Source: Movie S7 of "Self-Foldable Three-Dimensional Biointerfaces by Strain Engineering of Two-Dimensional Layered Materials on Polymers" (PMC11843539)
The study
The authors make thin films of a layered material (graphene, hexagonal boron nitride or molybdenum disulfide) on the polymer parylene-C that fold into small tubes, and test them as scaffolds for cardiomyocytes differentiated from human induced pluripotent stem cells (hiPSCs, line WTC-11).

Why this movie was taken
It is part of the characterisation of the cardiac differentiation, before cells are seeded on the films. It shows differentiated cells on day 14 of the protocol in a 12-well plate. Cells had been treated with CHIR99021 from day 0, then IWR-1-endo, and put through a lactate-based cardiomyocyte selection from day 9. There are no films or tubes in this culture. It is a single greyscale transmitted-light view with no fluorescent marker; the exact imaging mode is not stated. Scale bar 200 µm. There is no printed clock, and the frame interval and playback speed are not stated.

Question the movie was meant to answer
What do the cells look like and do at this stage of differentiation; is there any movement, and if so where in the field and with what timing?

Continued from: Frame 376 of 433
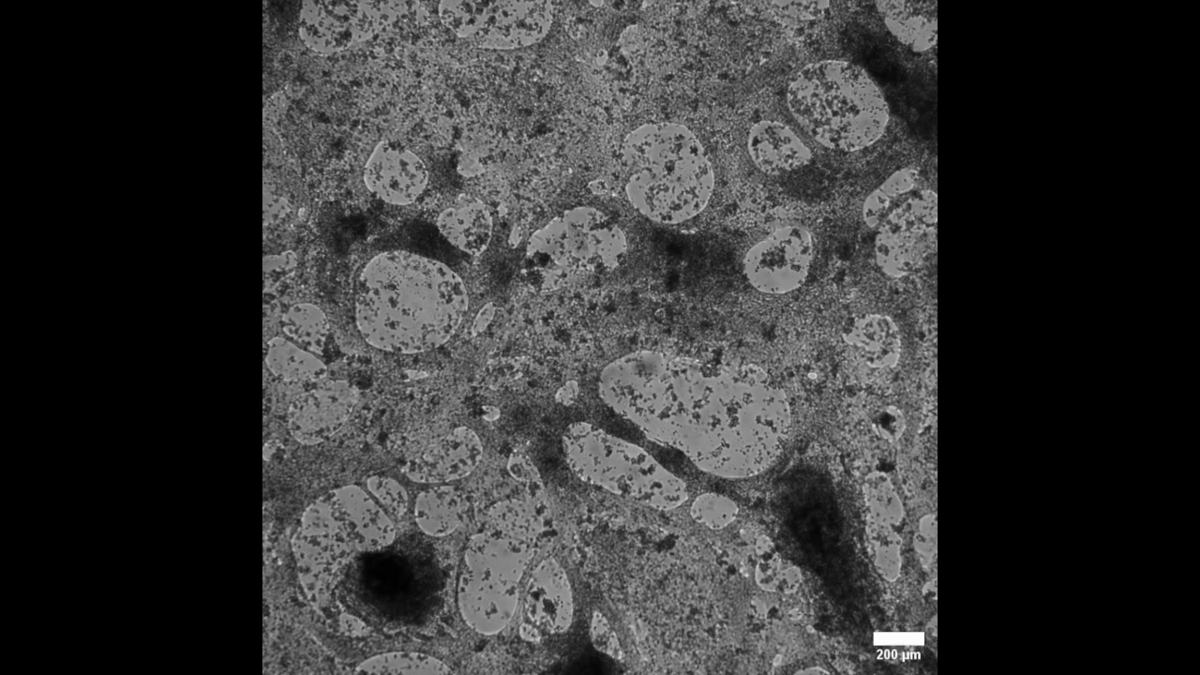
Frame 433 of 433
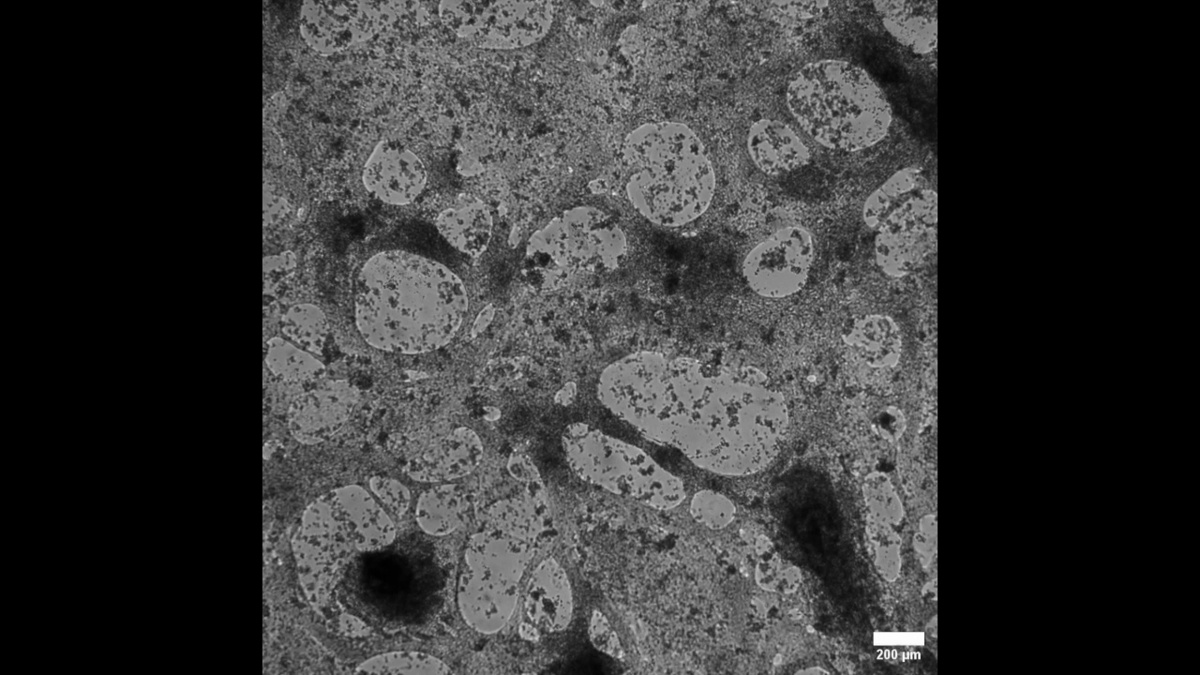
The cardiomyocyte sheet is still beating as the movie ends, caught in another contraction. Compared with the previous note, the central oval is stretched toward the central tissue by about 15 µm, the largest opening's lower rim is drawn inward by about 10 µm, and the upper-right oval is slightly stretched. In this last cycle the oval relaxes over about six to eight frames while the bridge drifts outward. The bridge then snaps inward over about three frames while the oval, already stretching, extends further, returning the sheet to almost the shape it had 16 frames earlier.

The recording spans 26-27 beats, and the slight slowing holds: the period is about 16.2 frames in the first half and 16.4 in the second, while stroke size stays constant. The pacing rate therefore drifts by about 1% without the contraction weakening. Movement is strongest in the bridge, then in the central tissue and the upper-right region, which take their turns within each cycle rather than together. Spontaneous pacing, spread through gap junctions and effective calcium removal remain the probable basis, but neither the pacemaker site nor beats per minute can be determined. The blurred patch near the opening's upper rim has left without disturbing that rim, as expected of loose material.

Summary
This day-14 sheet behaves as a spontaneously contractile tissue, most probably cardiomyocytes held together by adherens and gap junctions and pulling on softer or anchored neighbours. It does not contract in unison: shortening passes through it in sequence and some part is always moving. The bridge is drawn outward (frame 5), then snaps inward as its upper-left half shortens by about a tenth (frames 6-11). Shortening next runs through the central tissue and left-hand strand (frames 11-13), then the upper right (frames 13-17), which helps pull the central tissue back. The bridge moves through about 45-50 µm and the rims above the central tissue through about 25 µm, with no loss of stroke size. The kymograph shows no missed beat in 26-27, at 16.2 frames each early and 16.4 late, a slowing of about 1%. Shapes at matching phases (frames 1, 82 and 310) nearly coincide, so deformation is essentially elastic. Spontaneous pacing, gap-junction spread and calcium removal are the probable basis, known from other cardiomyocytes but not measured here.

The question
The movie answers this partly. By day 14 the cells form a dense, interconnected sheet with rounded openings and thick ridges (frame 1), and it beats. Movement is strongest in the bridge, then in the central tissue and the upper right; it is weaker in the left-hand strand, which moves in step with the centre, and only 2-4 µm around the dense lower-left mound. Frames 5, 9, 13 and 17 show one cycle, the kymograph shows its regular repetition, and frame 433 catches another contraction. Timing is clear only in frames: without an interval, beats per minute and conduction speed are unknown. Cardiomyocyte identity and purity, and which cells actively shorten, cannot be settled without labels.

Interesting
1. Fastest shortening moves about 1.5 mm from below the bridge to the upper field in some 12-13 frames, three quarters of a cycle. In older paced hiPSC-cardiomyocyte sheets excitation travels at about 0.2 m/s (PMC7511828) and would cross this distance in under 10 ms, so ordinary conduction cannot explain so large a share of a beat. Poorly coupled day-14 tissue detouring around the openings, or a wave circulating in it, could. So could mechanics: hiPSC-cardiomyocytes on rigid plastic show multiphasic motion even where action potentials are identical (PMC9299844). The sequence is certain, the cause is not. Calcium or voltage imaging, repeated with blebbistatin to stop movement, would separate these.

2. The dense lower-left mound and its neighbouring opening stay almost still. They may hold non-cardiomyocytes that survived lactate selection, or cardiomyocytes held by thick, stiff tissue. Confidence in the stillness is good, in either cause low. Calcium imaging followed by cardiac troponin T and vimentin staining would test it.

3. A clump inside the largest opening, apparently stuck to the floor, wobbles by only about 2 µm at the beat frequency. Thin matrix or cell processes may tether it to the rim; fluid pushed by the beating, or image compression at so small a size, could also explain it. Confidence is low. Fibronectin and actin staining, tracer beads, or laser cutting between clump and rim would help.

